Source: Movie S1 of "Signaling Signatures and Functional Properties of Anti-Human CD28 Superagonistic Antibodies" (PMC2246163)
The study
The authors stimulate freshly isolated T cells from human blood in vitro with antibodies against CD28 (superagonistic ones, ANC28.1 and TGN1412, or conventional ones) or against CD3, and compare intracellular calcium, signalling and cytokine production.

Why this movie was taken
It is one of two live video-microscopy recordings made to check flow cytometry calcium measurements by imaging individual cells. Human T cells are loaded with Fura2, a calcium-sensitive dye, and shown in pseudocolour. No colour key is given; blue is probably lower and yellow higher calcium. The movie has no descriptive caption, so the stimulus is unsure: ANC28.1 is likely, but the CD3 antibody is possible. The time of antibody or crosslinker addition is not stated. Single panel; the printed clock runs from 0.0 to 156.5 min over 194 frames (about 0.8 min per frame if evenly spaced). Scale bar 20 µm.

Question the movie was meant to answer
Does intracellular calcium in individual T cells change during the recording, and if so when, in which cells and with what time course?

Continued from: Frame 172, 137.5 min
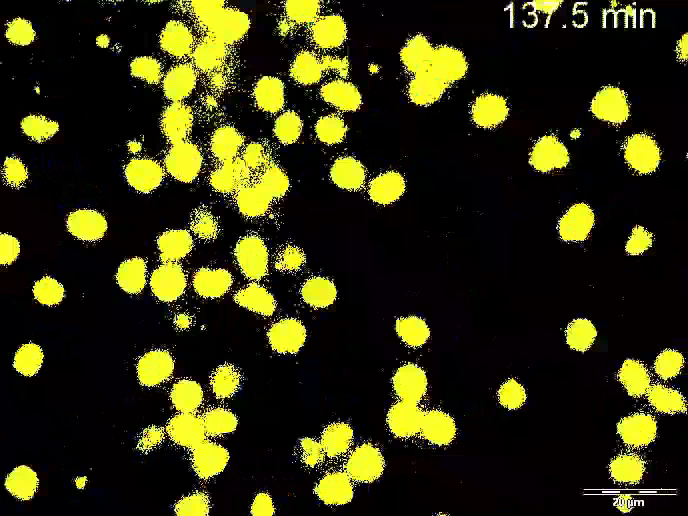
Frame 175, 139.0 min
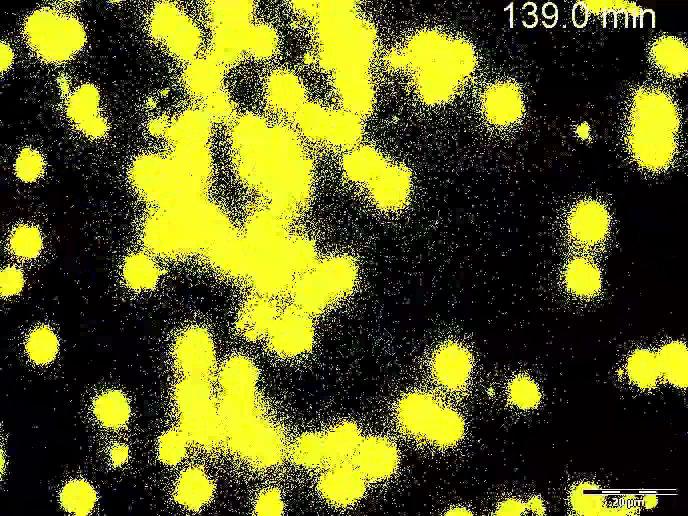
The T cells all still read at the top of the Fura2 scale, so the shared elevation has now lasted about 15 min from 124 min, and saturation would hide any further rise or partial fall.

Until 138.5 min, several isolated cells move in nearly the same direction, toward the right side of the field, at roughly 5-10 µm/min, while the upper three-cell cluster and many others stay put. Crawling cells would usually head different ways, so this probably shows loosely attached cells sliding or rolling in residual flow, which supports the fluid disturbance suggested last time.

By 139 min many isolated cells have vanished or changed place within half a minute, again too fast for crawling, while the upper cluster persists. A second disturbance, perhaps another addition, is likely. The cells broaden and merge as focus or gain changes, so this is not swelling or aggregation. The recovered signal makes lasting dye loss less likely. The speckled background is probably stray light or noise, although leaked dye is possible.

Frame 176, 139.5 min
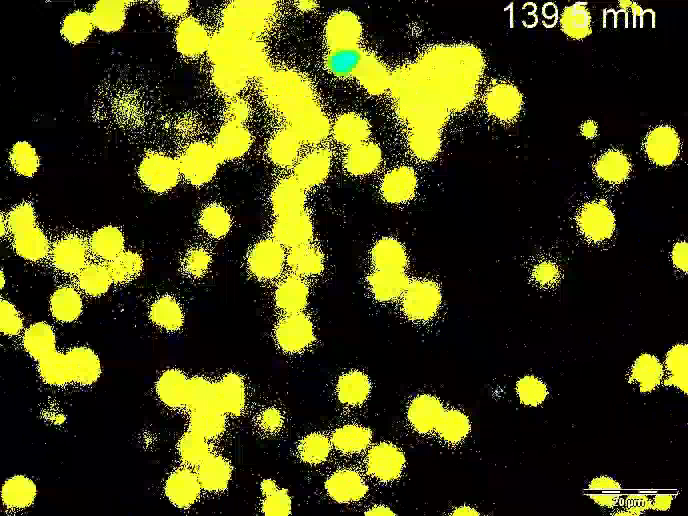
The T cells stay at the top of the Fura2 scale while many are carried to new places within half a minute, so calcium shows no resolvable response to this step. In the left half, a former gap now holds several round cells and the merged central mass has given way to a narrower chain. Crossing such distances would take a crawling cell minutes, so continued fluid movement is the likely cause. On the right, the small isolated body, its neighbouring cell and some lower pairs nearly keep their places, probably because they adhere better or lie in slower flow. Cells about 8 µm wide are distinct again, supporting focus rather than swelling as the reason they merged at 139.0 min. Faint smudges may be cells lifted out of focus.

One sharply bounded oval body in the upper chain, about 6 µm long, reads low beside high neighbours. It could be a low-calcium cell just carried in, but a damaged cell, debris or detector saturation, as suggested for the earlier low spots, is at least as likely.

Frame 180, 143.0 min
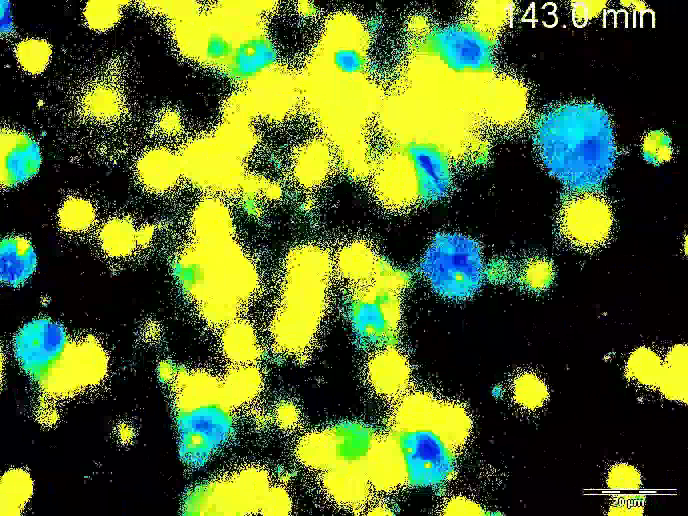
A growing minority of T cells now seem to lose their high Fura2 ratio and swell, probably because their membranes are failing rather than because they are recovering. A cell near the right-hand margin reads low and broader at almost the same place by 140.0 min, and only a small mixed-signal body lies there at 142.0. Two isolated right-hand cells, still high at 142.0 min, have low counterparts nearby at 143.0; the upper broadens from roughly 10 to 16 µm. Others switch within clusters while most neighbours stay high.

Prolonged calcium overload, or a permeabilising agent added late, could cause such ballooning and dye leakage, and the speckle between cells increases. A return to resting calcium should not swell cells. Detector saturation in very bright cells, or different cells carried in as others change place by 142.0 min, remains possible. These cells make damage a better explanation for the low oval body at 139.5 min, though saturation is not excluded.

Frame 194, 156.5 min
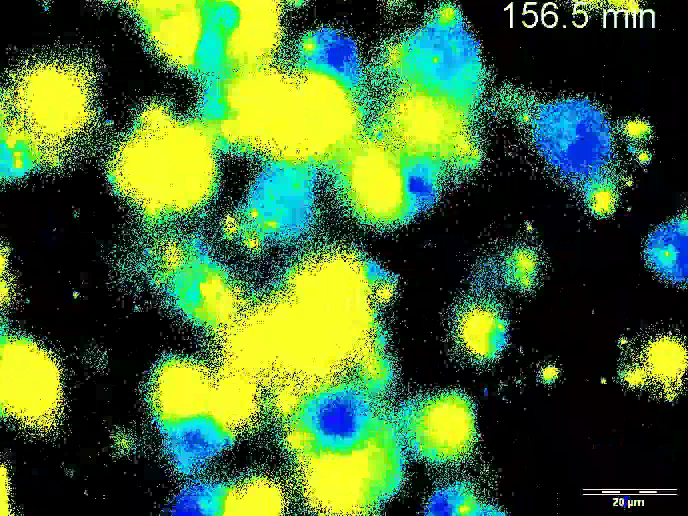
T cells continue to lose their high Fura2 ratio one by one, and some appear to be breaking down. The clearest is a central cell just below the upper cluster: high at 151.5 min, intermediate at 154.5, then low and broadened to roughly 13-18 µm by 156.5, with tiny high-reading bodies at its edge. Because it changes almost in place, arrival of a different cell is unlikely, so it strengthens the membrane-failure explanation over recovery. The swollen upper-right cell stays low throughout, while the upper cell in its neighbouring cluster broadens and a lower-central cell becomes fully low by 147.5 min. An isolated right-hand cell gives way to a roughly 4 µm body by 149.5 min, and small bodies later surround a right-margin cell, consistent with blebbing or fragmentation.

The switch is not uniform: the low cell in the lower-left pair reads high again by 147.5 min, perhaps through overlap. Many cells remain at the top of the scale, but dye loss, saturation and blur now make their true calcium and apparent enlargement uncertain.

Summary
T cells keep resting cytosolic calcium low by pumping. Receptor signalling produces IP3, which empties the ER store and opens Orai1, and the calcium entry that follows can drive NFAT. Until about 37 min, most cells read low in Fura2 while a few spiked or held plateaus, each on its own schedule. Most then rose almost together by 39 min. They fell quickly until about 44 min, but many settled above their earlier level, consistent with store release followed by modest continuing entry. From then until 123 min, cells spiked asynchronously and more often than before, while others changed place, mostly in one direction, so slow flow may have carried some. A second, nearly universal rise began at 124 min, neared the top of the scale by 126 and held, suggesting strong entry, perhaps through an ionophore, although crawling in mixed directions until about 137 min argues against a very large calcium load. Cells were abruptly displaced at 137.5-139.5 min, probably by fluid movement. From about 140 min some cells lost their high ratio one by one, several swelling or fragmenting, so membrane failure is likelier than recovery.

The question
The movie answers this partly. Calcium almost certainly changes in individual T cells. Most read low at 0 min, most but not all are high at 39.0, scattered cells are moderately raised at 103.5, and essentially all are at the top of the scale at 134.0. The first shared rise takes about two minutes and its peak fades within about five, but at 52 min a third of the cell area still exceeds a reading that only 5% exceeded before; this excess shrinks to roughly a tenth by 83 min, with the typical reading still slightly raised. The second rise lasts over 10 min. Between them, cells spike for one to several minutes at staggered times, some repeating after 2-3 min. The cause remains unknown because neither the stimulus nor the addition times are given, so no delay after antibody can be measured. The study's other recording shows staggered firing but no comparable shared step over about 100 min; its stimulus is also unknown here and its display differs, so it is not a control. Saturation hides peak heights, sampling may miss fast spikes, and dye loss makes the low cells at 156.5 unreliable.

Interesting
First, some cells stay low beside high neighbours at 39.0 min, yet nearly all respond at 124. They may lack sufficient CD28 or receptor signalling while still being able to raise calcium. I am fairly confident of the difference, but not that the same cells were followed. CD4, CD8, memory and CD28 staining after imaging would test this.

Second, cells with raised calcium travel at up to 15-19 µm/min around 62-69 and 99-107 min, although other work found that human T cells slow when calcium rises and that fast ones have baseline calcium (PMC5747518). Low-calcium cells and debris move the same way, so flow is the likelier explanation there. From 126-137 min, cells at saturated readings move at 5-7 µm/min in mixed directions, which looks like real crawling. Calcium may need to pass a threshold to stop migration. Confidence is low for the first period and moderate for the second. Tracking calibrated calcium beside inert beads, with and without an Orai1 blocker, would separate flow from crawling.

Third, cells switch from high to low one by one after 140 min while some swell, and small bodies surround several by 156.5. This suggests lytic death from calcium overload or a late reagent. Confidence is moderate. Propidium iodide, annexin V and raw 340/380 nm intensities would separate death from recovery or dye artefact.

